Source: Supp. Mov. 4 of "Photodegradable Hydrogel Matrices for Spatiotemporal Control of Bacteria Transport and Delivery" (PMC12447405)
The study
The authors fill a microfluidic channel with a photodegradable PEG hydrogel, set up a nutrient gradient along it, degrade chosen areas with patterned 365 nm light, and follow Bacillus subtilis in the channel.

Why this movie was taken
It is one of three time lapses that differ only in the light dose given to the middle region, here 42 mJ/mm² (partial degradation). The outlined boxes on either side received 168 mJ/mm² (full degradation to liquid). One is next to the sink well, where cells were loaded; the other is the "delivery" region, towards the nutrient source. From the device layout the sink is probably on the right and delivery on the left, but the frames do not label them. Live B. subtilis express GFP (green); non-motile 1 µm polystyrene beads (red) were loaded with them at about 10 beads per cell. Hydrogel outside the pattern was not deliberately exposed. Six frames, clock printed from 0.5 to 10 h; scale bar 100 µm.

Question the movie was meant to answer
Where are bacteria and beads found in the three regions over time, and do their numbers in each region change?

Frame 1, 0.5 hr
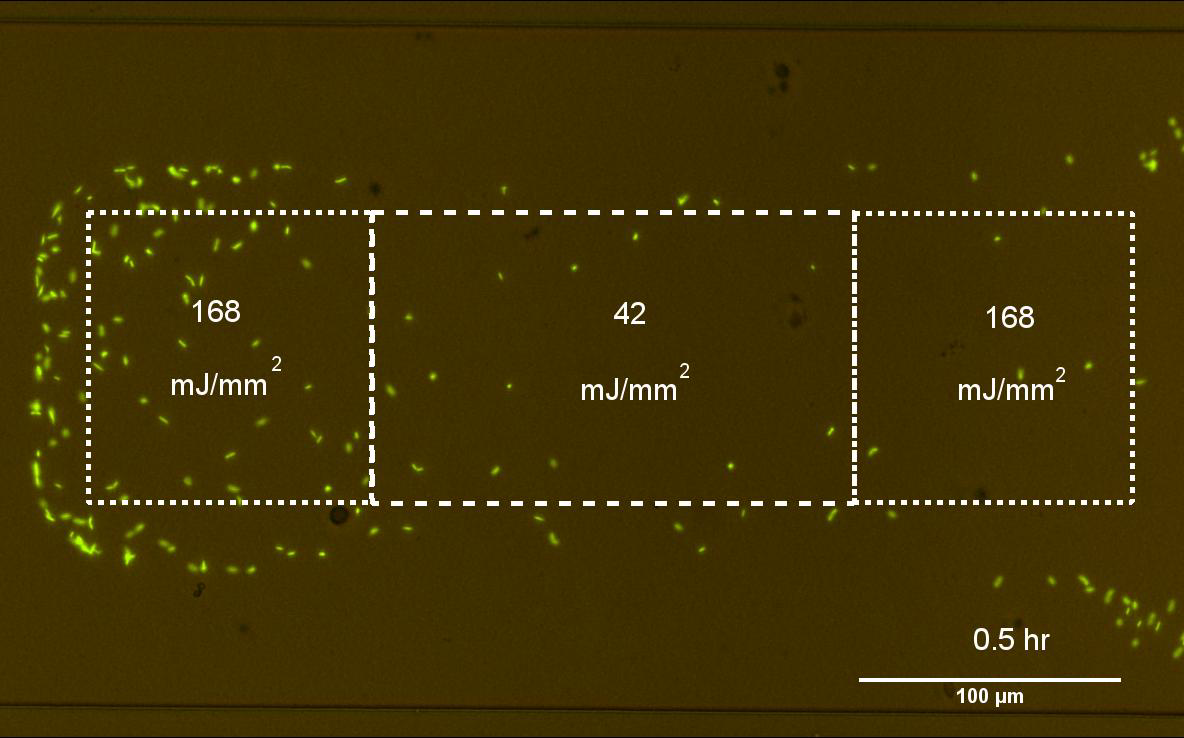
Bacillus subtilis is a rod-shaped bacterium that swims by rotating flagella over its surface, alternating runs and tumbles and lengthening runs when its chemoreceptors sense improving conditions. An intact PEG network usually has pores of nanometres, far too small for a cell nearly 1 µm wide, so cells need liquid or a loosened, broken-up gel to advance. The experiment asks whether a partly degraded middle lets cells pass from the sink to the nutrient side, and whether similarly sized beads, which move only by diffusion or flow, can follow.

By 0.5 h, GFP-expressing cells already occupy all three regions, and the presumed delivery region holds by far the most. If loading was only from the sink, they have crossed about 185 µm of partly degraded gel, so it is not a complete barrier. Swimming is the likely means, with chemotaxis a possible bias, but one frame shows neither. Cells line an arc about 20 µm outside the delivery box, probably where degraded material meets firm gel and stops them. The middle is sparse, suggesting transit rather than accumulation, and more cells gather beyond the sink-side box. Some paired rods may be dividing. I cannot identify any beads in the three regions.

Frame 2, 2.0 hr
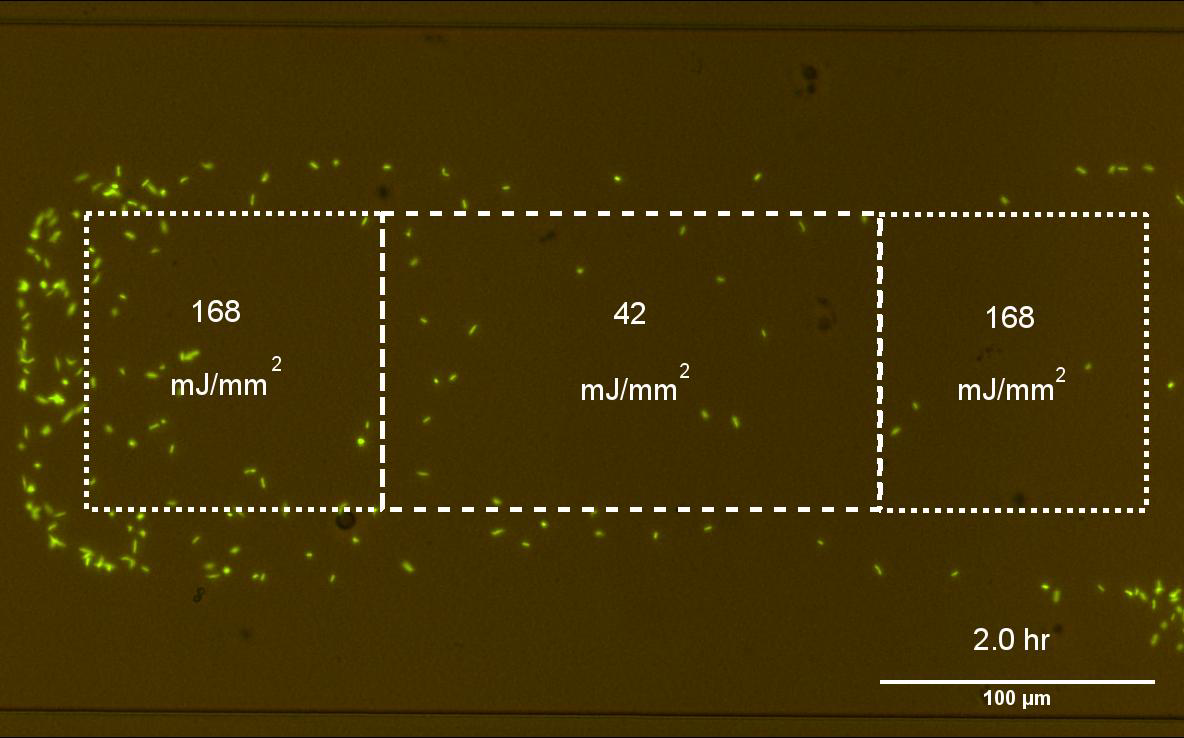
The bacteria remain concentrated in the presumed delivery region and have shifted toward its far end. The interior of that box is sparser, while cells crowd the band just beyond its nutrient-side edge. Swimmers heading up a nutrient gradient and trapped against firm gel would produce this pattern, but non-chemotactic swimmers also gather at walls. The arc lies at most a few micrometres farther out, so any gel erosion there is slight.

The partly degraded middle still holds few cells, about 13 before and 16 now, in different places, and the sink-side box holds three or four. Cells therefore probably keep moving through the middle, though 1.5 h between frames hides their paths and direction.

B. subtilis can double in about 20-30 minutes in rich medium, yet total numbers look broadly similar and I see no microcolonies. Net growth here is probably slow, unless departures offset divisions. I still cannot identify beads in any region.

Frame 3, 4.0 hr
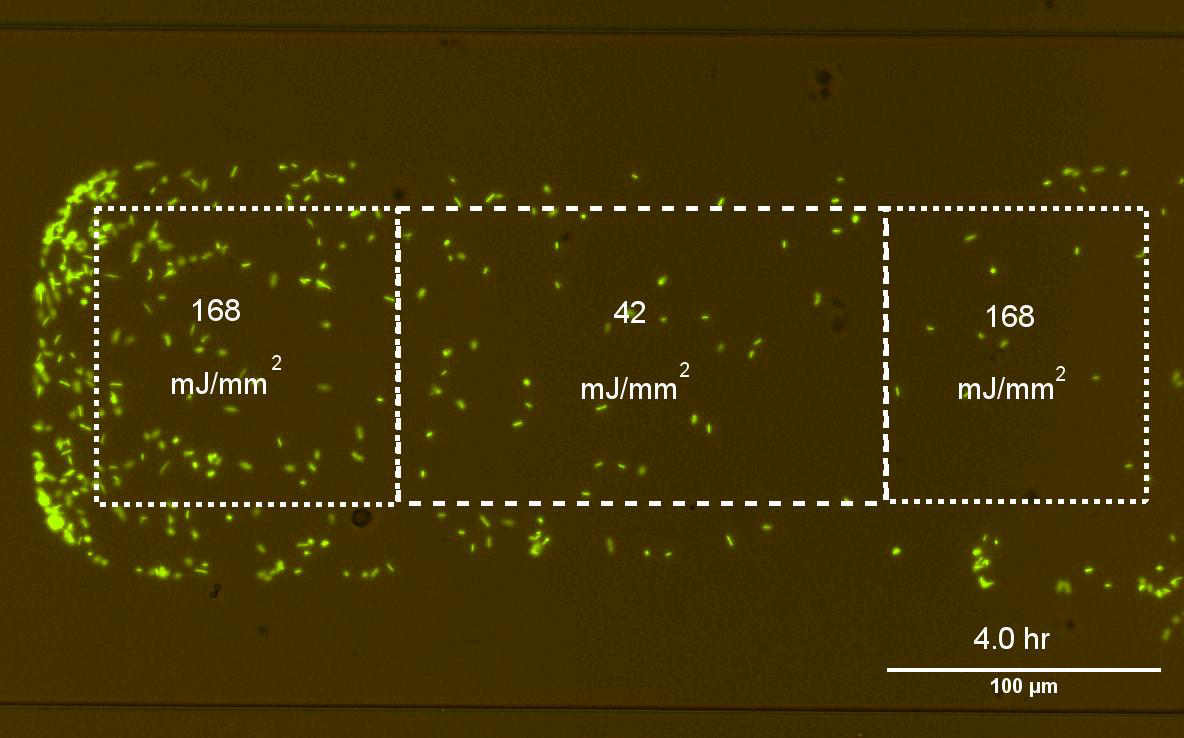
The bacterial population is now clearly increasing, at the presumed nutrient end and in the middle alike. Cells in the delivery box have risen two- to threefold, its sparse interior has refilled, and the delivery population with its surrounding band has roughly doubled. The band has thickened into dense clumps at both corners, one containing a bright mass several micrometres across that probably holds many overlapping cells. Division of trapped cells near the nutrient source would explain such clumps, but continued arrival and crowding at the wall could add to them. If division alone were responsible, one doubling in about 2 h would suffice, far slower than the 20-30 minutes possible in rich medium.

The partly degraded middle has risen from about 16 to roughly 40 cells, and the sink-side box from three or four to about ten, so both immigration and division are possible there. New small clusters alongside them favour some local division.

Relative to fixed marks in the gel, the arc has not advanced, so the firm gel still confines the cells. I still cannot identify beads in any region.

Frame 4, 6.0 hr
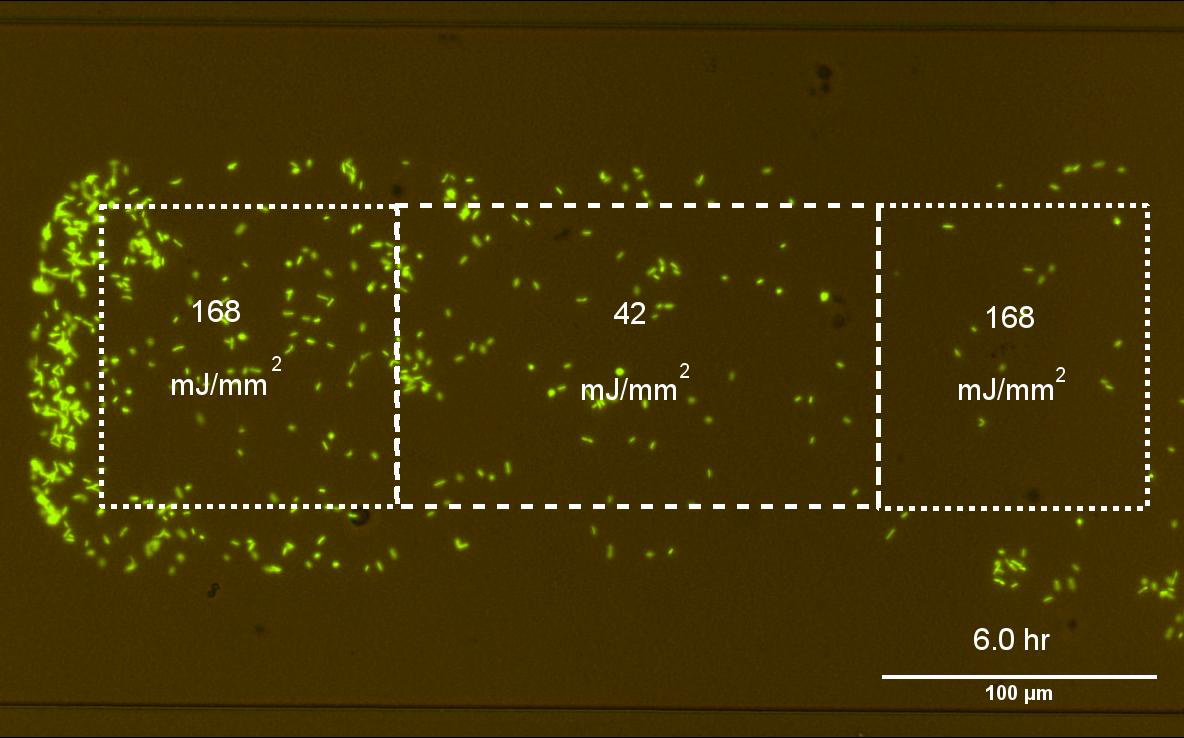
Bacterial numbers are still rising, now mainly in the partly degraded middle, where I count roughly 70 cells against about 40 at 4 h. Loose groups have appeared in its interior and along its border with the presumed delivery region. Local division probably contributes, but cells may also be spilling back from the crowded nutrient end or arriving from the sink. The sink-side box, at about a dozen, has hardly changed.

The delivery region gained only about 10-20%, so its rise has slowed sharply since the doubling between 2 and 4 h. The band beyond the box has filled inward with individually visible rods. The box interior holds only slightly more cells, redistributed into an upper-corner cluster and a sparse lower half. The arc's outer edge has barely moved, so intact gel still confines the cells.

The bright corner mass has shrunk and another has appeared higher along the arc, so the first was probably a changeable aggregate rather than a steadily growing microcolony. I still cannot identify beads.

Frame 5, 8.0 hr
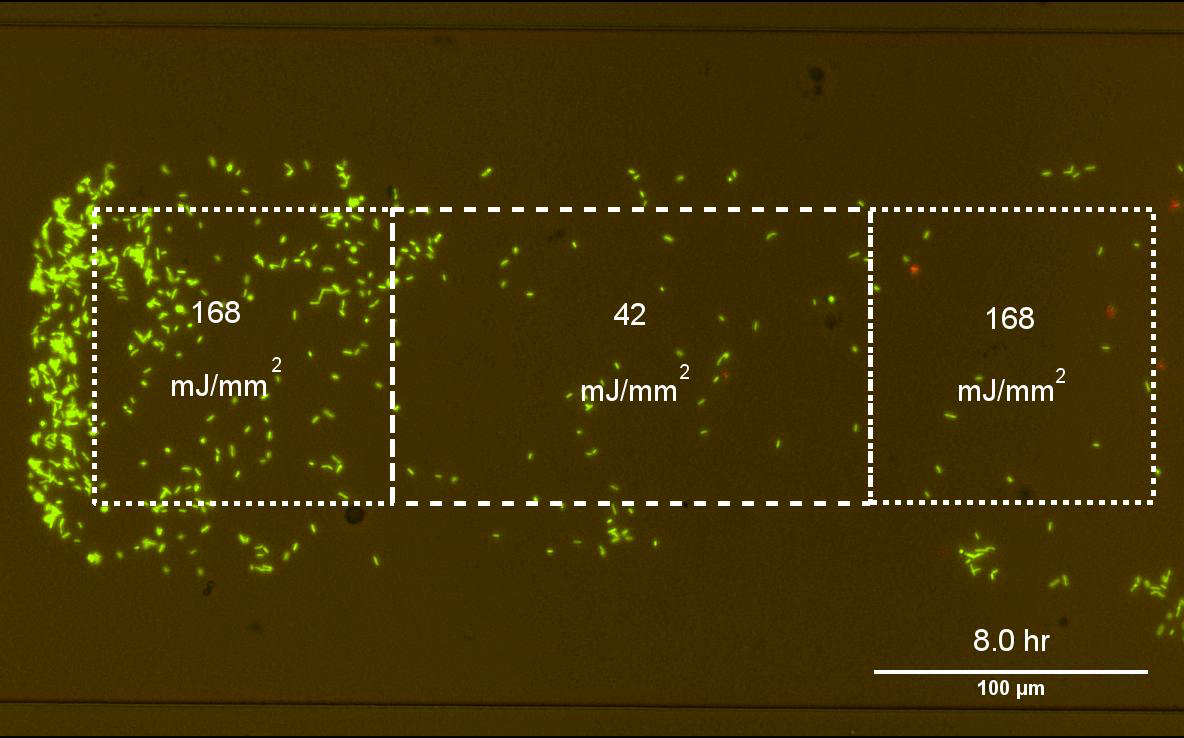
Many bacteria in the band beyond the delivery box have stopped moving about: numerous rods and clumps lie in the same places, often with the same orientation, as at 6 h. The upper-corner clump inside the box has also partly kept its form. Swimmers would not hold such an arrangement for 2 h, so these cells have probably settled or become wedged in crowded, softened gel. The box interior is fuller by about 30%, mainly in its upper half, while the band has grown little. Some rods there lie end to end in zigzag chains. In other work, sessile *B. subtilis* forms chains, whereas motile cells separate (PMC13277317), so settling and growth in place may go together here. The arc's outer edge has not advanced.

Cells in the partly degraded middle have dropped from about 70 to about 45, and their loose groups have largely dispersed, so those groups were not settled colonies. None of the arrangement there is retained, so these cells probably still move, and some may have entered the delivery region.

Beads are identifiable for the first time: two inside the sink-side box, two near its outer edge, and one faint candidate in the middle. This supports a sink on that side. Diffusion or slow flow could have carried them, but none is evident in the delivery region, where cells abound.

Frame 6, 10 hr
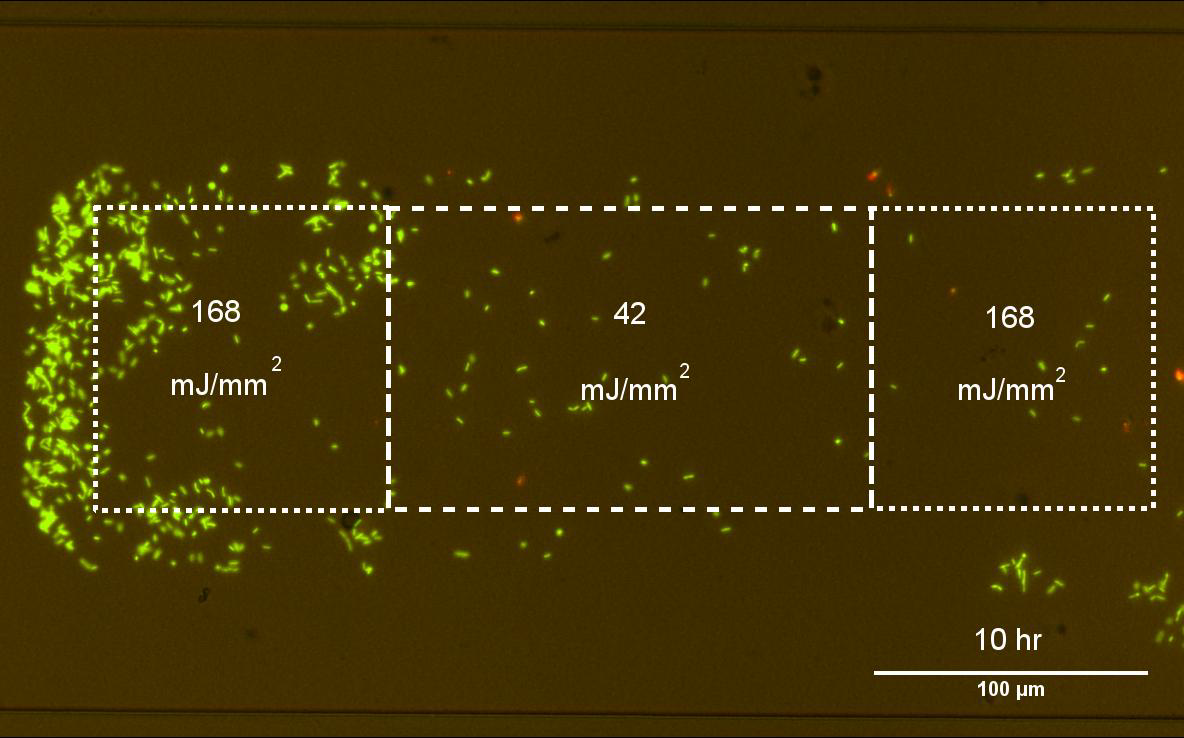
The nutrient-end population has largely stopped expanding and is split between settled and mobile cells. Most of the band beyond the delivery box keeps the arrangement it had at 8 h, as do the clumps in the nearby upper corner of the box, so these cells are staying put. Elsewhere in the box, cells have left much of the centre and lower half, leaving groups in both upper corners and along the lower edge. Those that cleared the centre probably swam off, though some may be out of focus. The interior count is similar or slightly lower, and the arc remains dense and confined. Crowding or nutrient or oxygen limits could slow growth, but none is measured.

The middle (about 40 cells) and sink-side box (about ten) have barely changed in number, but cells in the middle are in new places, so that population still appears mobile.

Two clear beads now lie within the middle, about 130 µm past its sink-side border, so the partly degraded material admits passive particles too. One clear and one fainter bead are in the sink-side box, and others lie just outside the outlines. A 1 µm bead in open water would typically diffuse 150-200 µm in 10 h but only about 80 µm in 2 h, and less in gel or near a surface, so slow flow may have helped. The delivery region shows one faint candidate at most. Despite loading at ten beads per cell, bacteria vastly outnumber beads there, consistent with motility plus growth.

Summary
B. subtilis* swims through liquid or loosened gel, stops where the network stays firm, and grows where conditions allow. By 0.5 h cells occupied all three regions. If loaded only at the sink, they had already crossed the partly degraded middle, most likely by swimming. They concentrated at the presumed nutrient end, within an arc just over 20 µm outside the delivery box. From 0.5 to 2 h they shifted toward that arc without obvious growth. From 2 to 8 h the delivery population rose roughly two- to threefold, fastest between 2 and 4 h, filling the band and then much of the box. Division probably drove much of this, though arrivals could contribute. By 8 h many cells in the band had stopped moving and kept their places to 10 h, while cells in the middle kept changing position. By 10 h the rise had largely stopped and cells had cleared the box's centre and lower half. The middle peaked near 70 cells at 6 h, then fell to about 40. The arc's outer edge barely moved, so firm gel confined cells throughout. Passive beads were identifiable only from 8 h.

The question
Bacteria were in all three regions in every frame, always most abundant at delivery. There they changed little to 2 h, roughly doubled by 4 h, rose more slowly through 8 h, then levelled. The middle held about 13, 16, 40, 70, 45 and 40 cells; the sink-side box rose from a few to about ten by 4 h and stayed there. Beads appeared at 8 h, two in the sink-side box plus a faint middle candidate. At 10 h two were clear in the middle and one clear plus one fainter in the sink-side box, with only a faint candidate at delivery. In the companion movies at 12.6 and 4.2 mJ/mm² the middle also held cells early but was nearly empty by 10 h, and I could identify no beads in any region. That fits a more open middle at 42 mJ/mm², but each dose is one run with different starting numbers. The answer is clear for bacterial location and trends, but partial for beads, which are few and could have been missed earlier, and for separating growth from migration.

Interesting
First, cells lived just over 20 µm beyond the delivery box from 0.5 h, and about 30 µm beyond it in both companion movies. The drawn outline may be smaller than the exposed area, scattered light or diffusing reactive species may have loosened gel there, or the bacteria may have pushed in. The nearly fixed edge argues against continuing intrusion. The occupancy is certain, its cause is not. Tracer diffusion before loading would test it.

Second, many band cells held the same positions from 6 to 8 h and from 8 to 10 h, and end-to-end chains appeared at 8 h, whereas cells in the middle kept no arrangement. I am confident that a settled group formed at the nutrient end, but not whether cells switched to a sessile, chained state or were simply wedged in soft, crowded gel. A few cells at the sink-side edge of the field also stayed in place through much of the movie, so stopping did not require the nutrient end. Second-scale imaging with a flagellin (*hag*) reporter, or a mutant locked in the motile state, would test it.

Third, the nutrient end held the largest numerical gain, yet its rise slowed after 4 h and nearly stopped by 10 h while much of the box lay empty, so physical space there was not exhausted. Nutrient or oxygen limitation, settling, or departures could explain this; confidence is low. Refreshing medium, measuring oxygen and tracking divisions would separate them, with a chemotaxis mutant to test the early bias.

